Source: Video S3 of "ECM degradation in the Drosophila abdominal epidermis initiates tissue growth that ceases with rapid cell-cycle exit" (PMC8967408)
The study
The authors image the abdominal epidermis of living Drosophila pupae, where small progenitor cells called histoblasts replace large larval epithelial cells (LECs), and study cell division, tissue mechanics and the basal extracellular matrix.

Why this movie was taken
It shows annular laser cuts, which isolate a patch of tissue from its surroundings to probe its mechanics. Cell junctions are marked by E-cad::GFP (grey). Title cards separate the sections: histoblasts in wild type, histoblasts in pupae overexpressing the matrix protease MMP1 or its inhibitor TIMP in LECs (32B-GAL4), and wild-type LECs; the exact order of the middle sections is not certain. Panels, left to right, are different ages: 16, 21, 26 and 31 h after puparium formation (hAPF); a panel may be empty. Red outlines mark the cut region: a circular ring for histoblasts (inner diameter about 46 µm, outer about 58 µm), an ellipse for LECs. Frames were acquired every 5 s; a clock in seconds is printed. Scale bar 50 µm in the LEC section.

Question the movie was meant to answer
How does the tissue inside the ring change in size and shape after the cut, and does this depend on age, cell type or treatment?

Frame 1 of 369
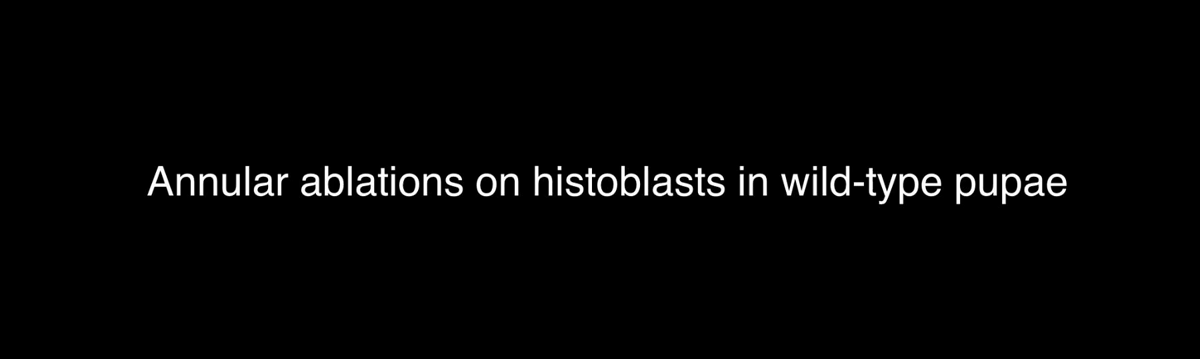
The abdominal epidermis of the fly pupa is a single sheet shared by two cell populations. Histoblasts, small diploid progenitors set aside in nests, proliferate and spread, while the large polyploid larval epithelial cells (LECs) around them are, as known from other work, extruded and cleared. E-cadherin, tagged here with GFP, joins neighbours at apical adherens junctions, where actomyosin pulls on the cell outlines. Basally, the cells attach through integrins to an extracellular matrix that can resist or anchor their deformation.

In such a sheet each patch is held in shape by its neighbours and its matrix. An annular cut severs the lateral, in-plane connections, so the island inside should relax toward the shape set by its own contractility, elasticity and remaining basal attachment. Shrinkage would mean that surrounding tissue had been stretching it, expansion that it had been compressed, and unequal recoil along two axes that stress was anisotropic. Little movement could mean low stress or firm anchorage, which is probably why matrix-altering MMP1 and TIMP are tested later.

No tissue is visible yet: the opening card announces only histoblasts in wild-type pupae, the baseline against which age, treatment and LECs can be compared.

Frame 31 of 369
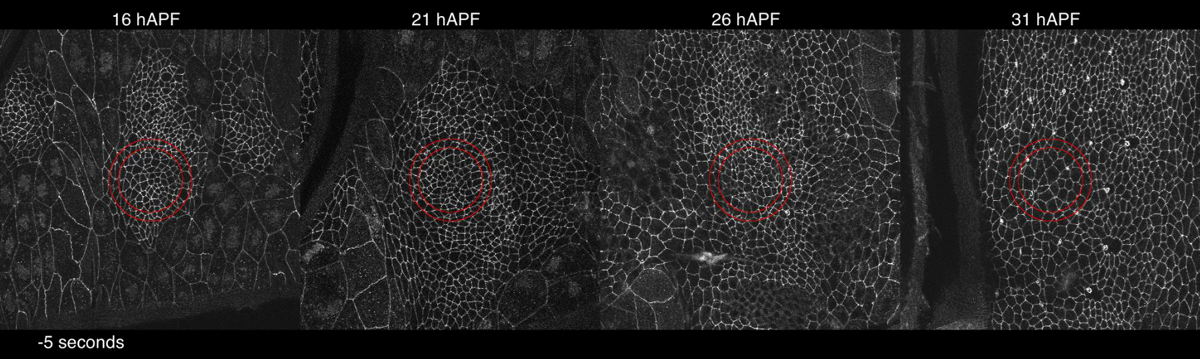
Five seconds before the cut, each tissue is still intact and held in shape by its neighbours, so these frames give the reference shape for the later recoil. The panels are different pupae, but together they show histoblasts taking over the epidermis. At 16 hAPF they form compact nests of tiny cells, hemmed in by much larger LECs. At 21 and 26 hAPF they occupy progressively more of the surface, with LECs remaining at the margins, and at 31 hAPF they fill the imaged epidermis. Proliferation, spreading and LEC loss probably all contribute.

The ring's fixed size therefore samples a changing mechanical setting: at 16 hAPF it nearly spans a nest, so the cut lies close to the LEC boundary, whereas at 31 hAPF it lies within continuous histoblast tissue. The older island also contains fewer, larger cells. The scattered E-cad-rich spots at 31 hAPF are probably sensory-organ cells, though dying cells could look similar.

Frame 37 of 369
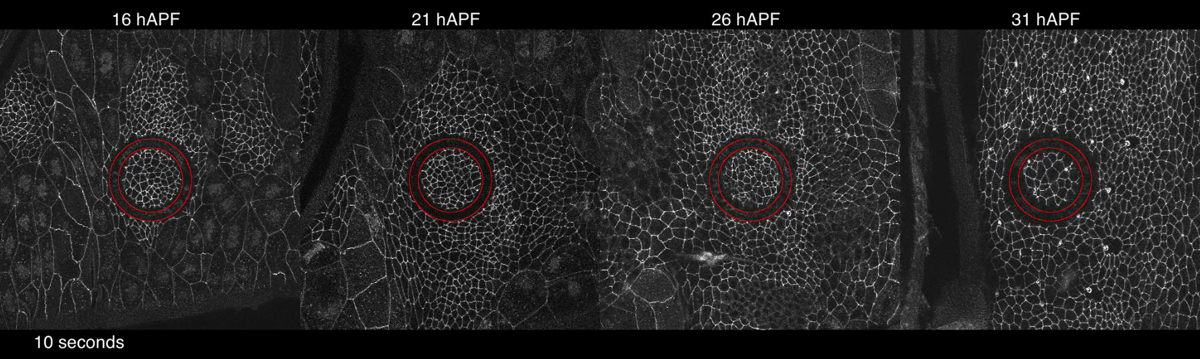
The cut has freed each histoblast island from its neighbours, and the first recoil is faster in the older tissue, so the sheet deforms more readily with age. The junctions are still intact at 0 s. By 10 s E-cadherin outlines are gone from the ring, so the fastest part of the recoil falls between frames. Bleaching alone could darken the ring, but it would not move the cells on either side.

At 16 and 21 hAPF the islands have lost only 2-3% of their area and still nearly fill the inner outline. At 26 hAPF the island has lost about 8%. At 31 hAPF it has lost about 21%, carrying its E-cad-rich cells inward, while the surrounding epithelium has retracted beyond the outer outline. Both edges pulling back is what a stretched sheet does. Within seconds this is probably mainly elastic relaxation, since division and growth are too slow.

Faster recoil can mean more tension or less drag from outside the cells, and this cut alone cannot separate the two. Weaker basal attachment is the better guess, because in another movie of this study junctional myosin in histoblasts falls with age, although bleaching may add to that fall.

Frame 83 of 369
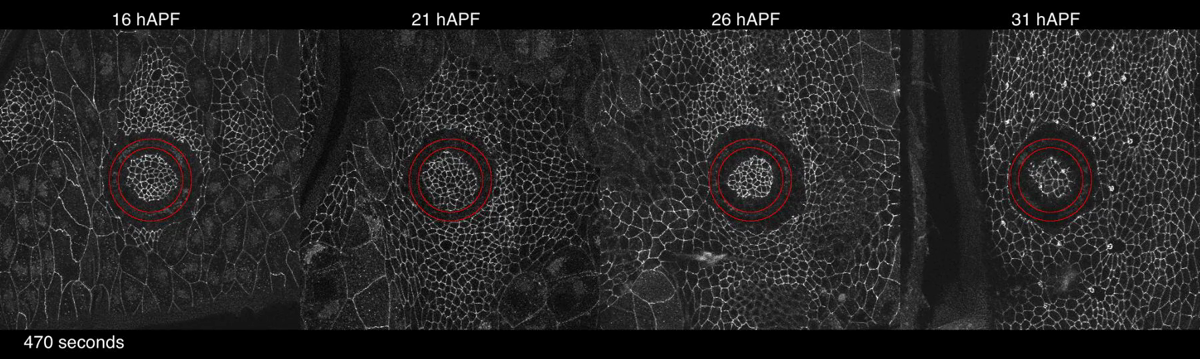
The freed islands contract at age-dependent rates, so the young tissue is not only less deformed at first but also slower to relax. The 31 hAPF island reaches most of its 57% area loss within about 60 s. The 26 hAPF island takes about 180 s and loses roughly half. The 16 and 21 hAPF islands creep inward for five to six minutes, ending about 30% and 17% smaller, so 21 hAPF changes least and recoil does not rise steadily with age. Slow creep at young ages fits strong drag or anchorage beneath the cells, although weak tension would also give a small final change.

At 26 hAPF the cells stay together but with smaller apices and more crowded E-cadherin outlines, so the loss of area is mainly cell shrinkage. After about 400 s this island begins to widen again, so its contracted state is not a fixed plateau.

The surrounding tissue also behaves differently with age. At 26 hAPF it keeps retracting until about 280 s, and some cells bordering the gap are flattened along it. At 31 hAPF it recoils fastest, to a hole about 77 µm across by 80 s, then advances again to about 69 µm by 470 s. This may be early repair, spreading edges or relaxing contractility; myosin is not labelled. No gap has closed by 470 s.

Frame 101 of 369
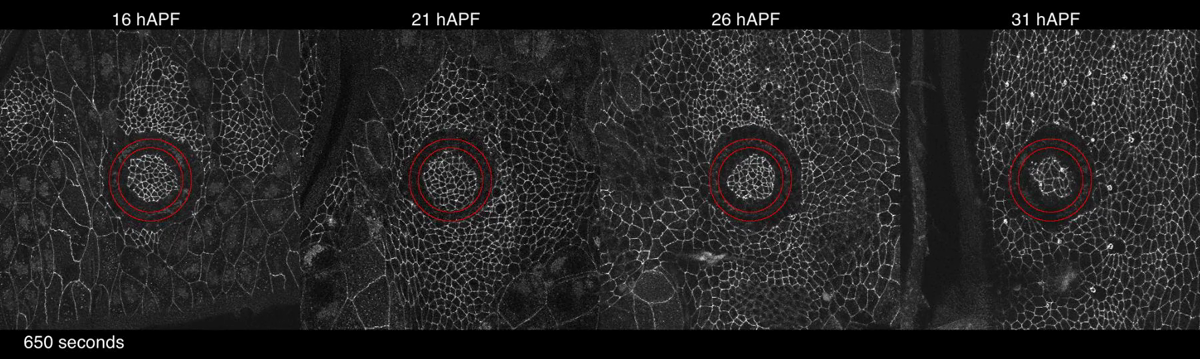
The 26 hAPF island is re-spreading while the other freed islands hold nearly constant, so contraction after the cut is partly reversible in this tissue. Its outlined area rises by about 14% in these three minutes and now stands roughly a quarter above its minimum, with a fuller, rounder outline and visibly more open apices. Elastic recoil would not reverse itself, so contractility has probably eased or the island's edge is spreading; a focus shift could contribute, but apices and outline open together.

The 16 hAPF island remains about 30% smaller than before the cut and the 21 hAPF island about 16% smaller, so both have reached a lasting balance between contractility, cell resistance and basal anchorage. The 31 hAPF island is now clearly the smallest, at less than half its starting area, and the 26 hAPF island has come back close to the 16 hAPF one.

The surrounding epithelium at 26 hAPF stays retracted, with flattened cells along the gap. At 31 hAPF the hole keeps the smaller size it reached earlier and narrows no further. No gap has closed by 650 s, so the islands are still mechanically isolated within the plane of the epithelium.

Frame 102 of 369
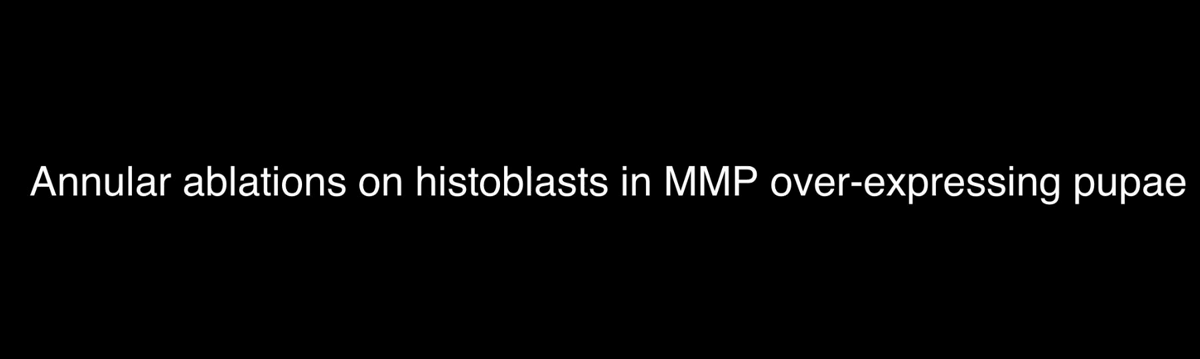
The experiment now turns to the basal matrix, with histoblasts in pupae overexpressing MMP; no tissue is visible yet. According to the background, MMP1 is made in the LECs through 32B-GAL4, so it probably reaches the matrix beneath the histoblasts by secretion from neighbouring cells. From other work, MMPs cleave basement-membrane components and so weaken the layer to which integrins anchor the epithelium.

This addresses what the wild-type cuts left open: whether the 16 and 21 hAPF islands recoil slowly and shrink least because their tension is low or because their matrix holds them. If the matrix holds them, islands lacking that support should contract faster and further at a young age, resembling wild type at 26 and 31 hAPF. Unchanged recoil would argue for low tension, or for incomplete matrix loss. Greater recoil would not be decisive, since matrix loss could also alter contractility or the pull from LECs.

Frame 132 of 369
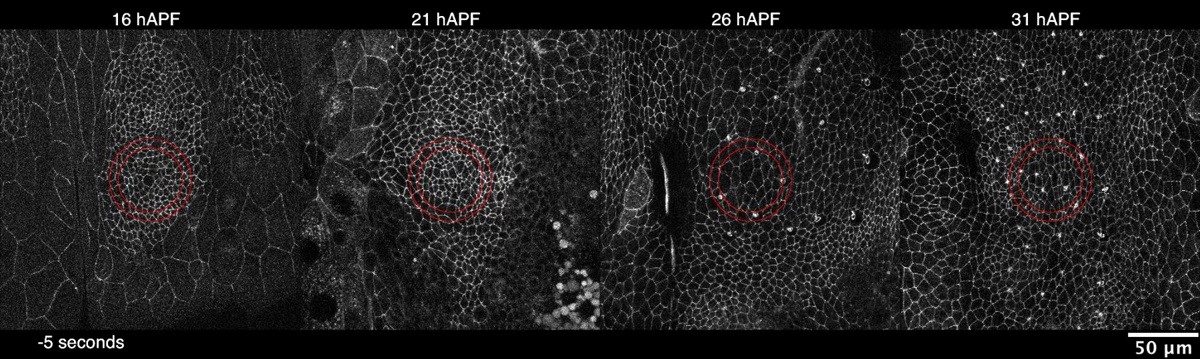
Before the cut, the MMP-overexpressing epidermis is still a continuous sheet. Histoblast E-cadherin junctions are intact inside every ring, so MMP has not by itself pulled the cells apart. Nest growth and replacement also still proceed: tiny histoblasts sit among LECs at 16 hAPF, while histoblasts cover nearly all the imaged surface at 26 and 31 hAPF. The matrix is unlabelled, so how much MMP removed cannot be judged here.

As in wild type, the young islands contain many small cells and the older ones fewer, larger cells, but not in strict order of age. The 26 hAPF ring holds the fewest and widest, about 23 cells against about 40 at 31 hAPF, and this pupa already has E-cad-rich spots. It therefore looks closer to the wild-type 31 hAPF tissue; this could reflect body region, staging or MMP, and one pupa cannot say which. Rounded bright cells beside the 21 hAPF nest are probably haemocytes, perhaps carrying LEC debris. The 16 and 21 hAPF recoils will be the most telling comparisons.

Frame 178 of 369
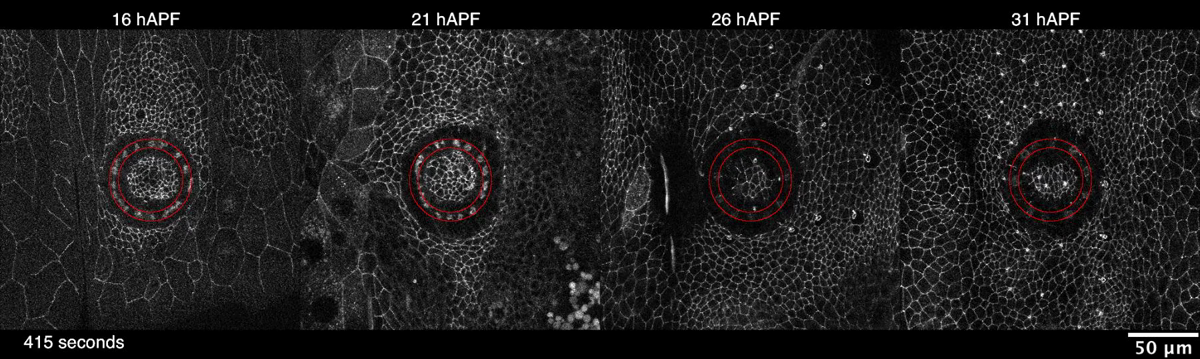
With matrix-degrading MMP expressed in the LECs, the 21 hAPF island loses about 38% of its area, roughly twice as much as its wild-type counterpart. This favours basal matrix restraining these histoblasts over tension simply being absent, although altered contractility or pull from LECs could contribute, and each condition shows one pupa. The 16 hAPF island weakens the case: it shrinks by about a quarter, no more than wild type. Perhaps MMP has not yet removed enough matrix there.

At 21 hAPF half of the recoil is over by about 45 s and nine tenths by about 115 s, several times faster than in wild type. The cells stay joined with smaller apices, while the surrounding histoblasts retract past the outer outline and are squeezed into flattened rows along the gap.

The 26 hAPF island contracts most, losing over 60%, faster than wild type, though its tissue also looks older. The 31 hAPF island shrinks by about 45%, no more than wild type. It shortens about twice as much along one axis as across it, and the 16 hAPF island also ends wider than tall, hinting at unequal stress or anchorage.

After about 205 s the 21 hAPF island partly re-spreads and its apices reopen, as if contractility eases; a focus change may contribute. No gap has closed; the patches within the ring are probably laser-damage residue, not new junctions.

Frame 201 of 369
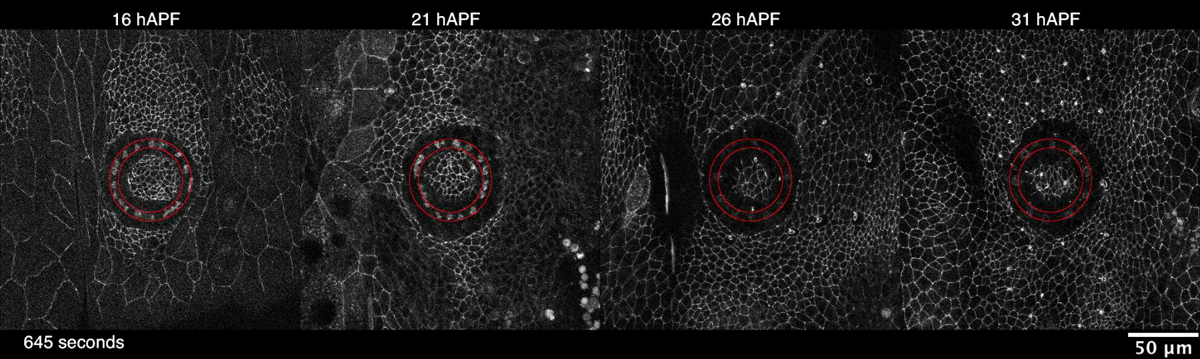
The matrix-weakened islands stay freed and contracted to 645 s, but the 21 hAPF island is still changing inside. Its visible outline, which had partly re-spread, falls by about a fifth and ends well inside that of its wild-type counterpart. At the same time its remaining apices stay open and fewer are visible. Cells at its edge have probably constricted or tilted out of view while central cells relax. Changing focus could also contribute, because surrounding histoblast outlines fade in the same panel, so this is not clear contraction or clear re-spreading.

The 16 and 31 hAPF islands are nearly steady, and the 26 hAPF island opens only slightly, unlike the wild-type 26 hAPF island, which visibly re-spread. The surrounding histoblasts stay retracted, with flattened cells still lining the gap, and no gap has closed.

Beside the 21 hAPF nest, the rounded bright cells change from a crowded cluster toward a sparse chain. Some shift relative to the nearly static epithelium and others drop out of view, which fits loose haemocytes moving beneath it, although a changing focal plane would also make some disappear.

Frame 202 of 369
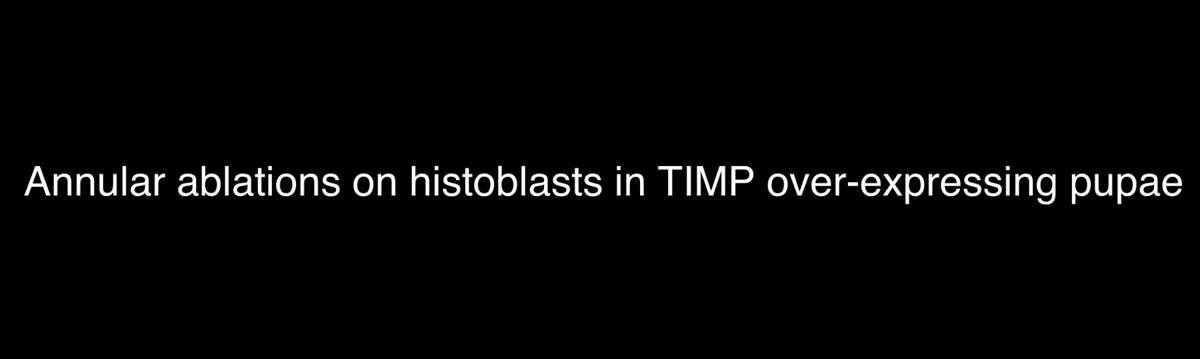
The experiment now turns to the opposite perturbation, histoblasts in pupae overexpressing TIMP; no tissue is visible yet. From other work, TIMP is a secreted inhibitor that blocks the catalytic site of MMPs, so TIMP made in LECs should protect the basement membrane, including that beneath neighbouring histoblasts, from the pupa's own proteases.

This tests whether matrix removal is part of normal development. If wild-type islands shrink more at 26 and 31 hAPF because endogenous MMPs have by then loosened the basal anchorage, TIMP should keep older islands close to their original size, resembling wild type at 21 hAPF. If they still contract strongly, rising tension, another protease or incomplete inhibition would be more likely. Weak recoil would support matrix restraint without proving it, because persistent matrix could also slow LEC replacement or histoblast spreading and so change the tension itself. The 26 and 31 hAPF islands should therefore be the most informative.

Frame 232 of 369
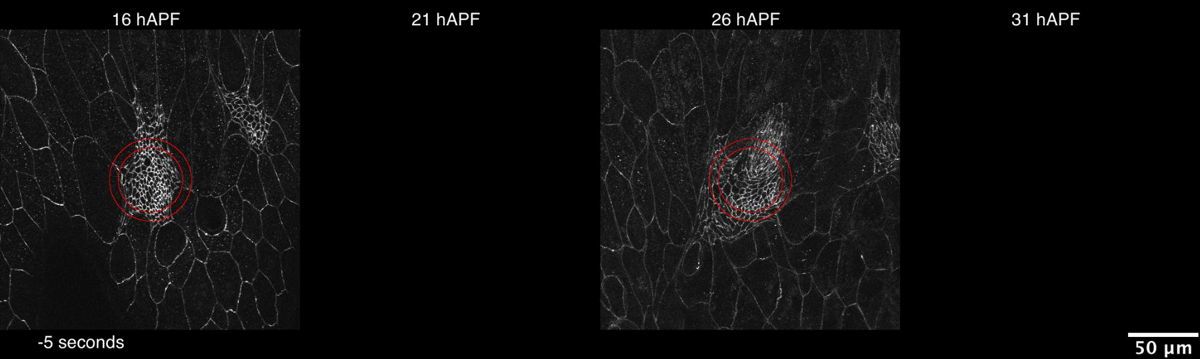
With TIMP made in the LECs, histoblast expansion is strongly held back even before any cut. At 26 hAPF the nest is still a compact patch little wider than the ring, surrounded by intact LECs, whereas wild-type histoblasts of that age already cover much of the surface. This fits a requirement for MMP activity, probably matrix remodelling, in nest spreading and LEC replacement. The nest covers about the same area as at 16 hAPF, roughly 3,000 µm², and many of its apices are drawn out into narrow, curved shapes. Growth therefore seems to have stalled as well as spreading: a time-lapse movie of a TIMP pupa in this study also shows nests that do not expand between about 16 and 34 hAPF, and the authors report no divisions from 16 to 31 hAPF. Delayed LEC loss or general developmental delay could also contribute.

Junctions inside both rings are intact. Only 16 and 26 hAPF were cut, so the 31 hAPF test I proposed is unavailable. The ring runs close to the LEC boundary at 26 hAPF and largely through LECs at 16 hAPF, so weak recoil could reflect retained matrix or this altered mechanical setting.

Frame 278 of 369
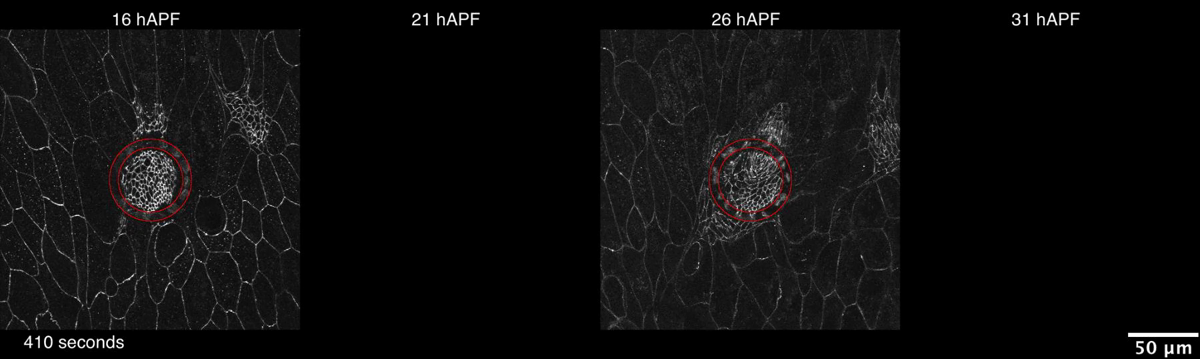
With TIMP made in the LECs, the freed histoblast islands barely contract, the opposite of the MMP result. At 26 hAPF the island still nearly fills the inner outline at 410 s, having lost only about 4% of its area, and the histoblasts left outside stay close to the outer outline, whereas both edges pulled back strongly in wild type of that age. The 16 hAPF island also loses only about 4%; it looks drawn in mainly because the nest never quite filled the ring. What little recoil occurs is essentially over by 30 s, with no slow contraction afterwards, so wounding alone does not make these cells constrict over minutes.

This supports the idea that endogenous MMP activity normally loosens basal anchorage by 26 hAPF, and that preserved matrix holds the island in place. Low tension in a crowded nest that failed to spread would look similar, and the nearby LEC boundary may also matter.

Beside the 16 hAPF nest, LEC junctions hidden at -5 s are already visible at 0 s, before the ring is cut, so an optical obstruction cleared and no junctions formed.

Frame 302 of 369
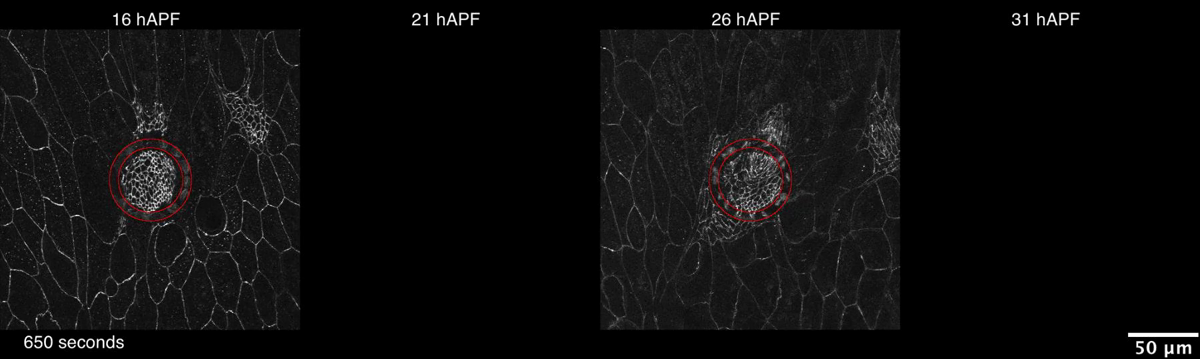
The TIMP islands hold almost the same size and shape from 410 to 650 s, so their weak recoil is a lasting mechanical state rather than a delayed contraction. At 26 hAPF the freed histoblasts still nearly fill the inner outline, and those left outside remain close to the outer one. The 16 hAPF island is also unchanged, with its small apices still tightly joined.

Over comparable times the wild-type 26 hAPF island lost about half of its area before partly re-spreading, and the MMP island lost over 60%, so slow viscosity alone is unlikely to explain the difference. The TIMP islands show no such re-spreading either, as expected if they never contracted. Preserved basal matrix probably keeps carrying the load once lateral connections are cut, although low tension in the confined nest remains possible.

The surrounding LECs keep their outlines, and neither gap closes. Any repair response is therefore too weak or too slow to reshape the tissue within eleven minutes.

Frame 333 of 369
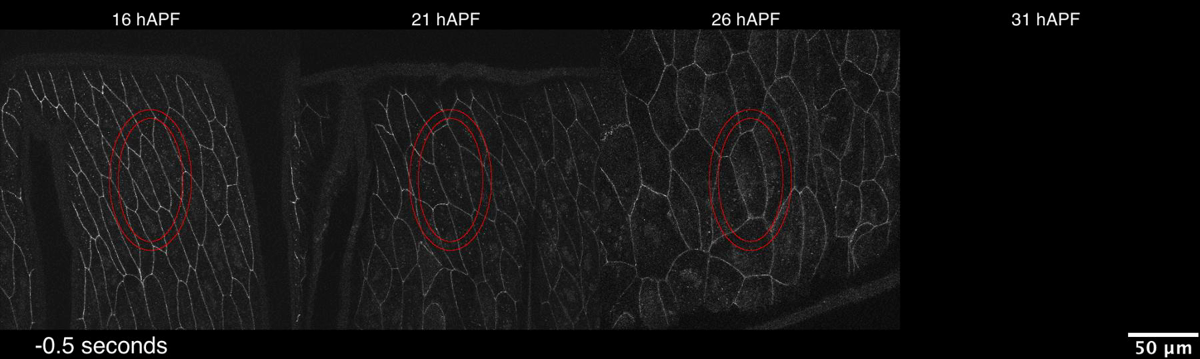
The experiment now turns to the wild-type LECs, asking whether the cells surrounding the nests carry tension that could pull on the histoblasts. Just before the cut, their E-cadherin junctions form a continuous sheet. At 16 and 21 hAPF the LECs are slender and aligned, with the ellipse's long axis running roughly along them. At 26 hAPF they are broader and more polygonal, which could reflect spreading or relaxed anisotropic tension as the tissue is remodelled, or simply a different body region in another pupa.

Elongation alone does not reveal the direction of stress; unequal recoil along the two axes would. The ellipse encloses parts of several LECs at 16 hAPF but little more than one whole cell and fragments at 26 hAPF, so the cut will sever many of the cells it isolates. Membrane damage and loss of cortical tension may therefore affect recoil more than in histoblasts. No 31 hAPF LEC cut is shown, probably because few LECs remain by then.

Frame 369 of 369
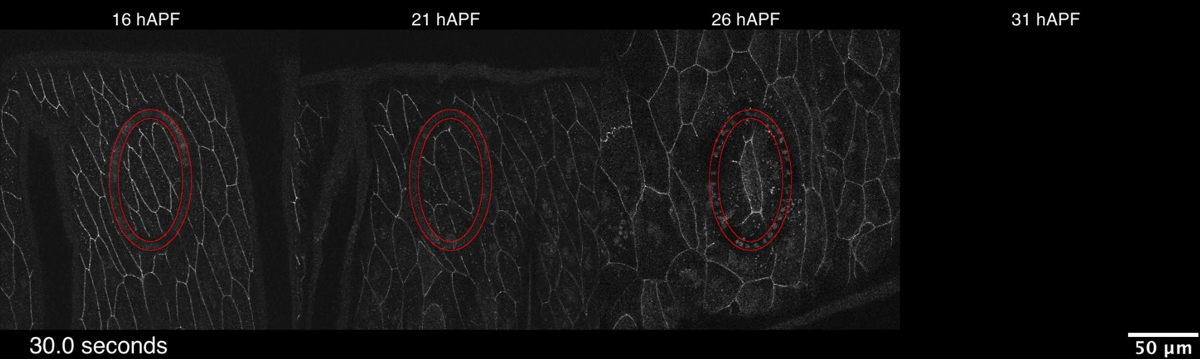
The freed LECs also recoil more with age. At 16 hAPF the island does not shrink measurably, at 21 hAPF it creeps in by about 10% and is still moving at 30 s, and the one whole cell isolated at 26 hAPF collapses to less than half its area.

That cell shrinks in two steps. In the first 4-6 s it loses about a fifth of its width and a tenth of its length, pulling short stubs of severed junctions inward while junction vertices outside the cut move outward. This is recoil of tissue under tension, probably stronger across the cell than along it, which makes relaxed anisotropic tension less likely. The cell then pauses until about 12-15 s. It narrows again to about three fifths of its original width by 30 s and shortens further, although the vertices outside no longer move. Its E-cadherin signal rises while distant LECs do not brighten, as expected of a shrinking apex.

The second step is therefore probably contraction within the cell, perhaps triggered by the wound; LECs do constrict apically during normal replacement [PMC3314956]. Collapse after membrane damage is also possible, since the cut wrecked the neighbours and left debris. Endogenous matrix loss could aid the early recoil, but no MMP or TIMP cut tests it here. Tense LECs could pull on histoblasts, though this cut does not show it, and contraction is unfinished at 30 s.

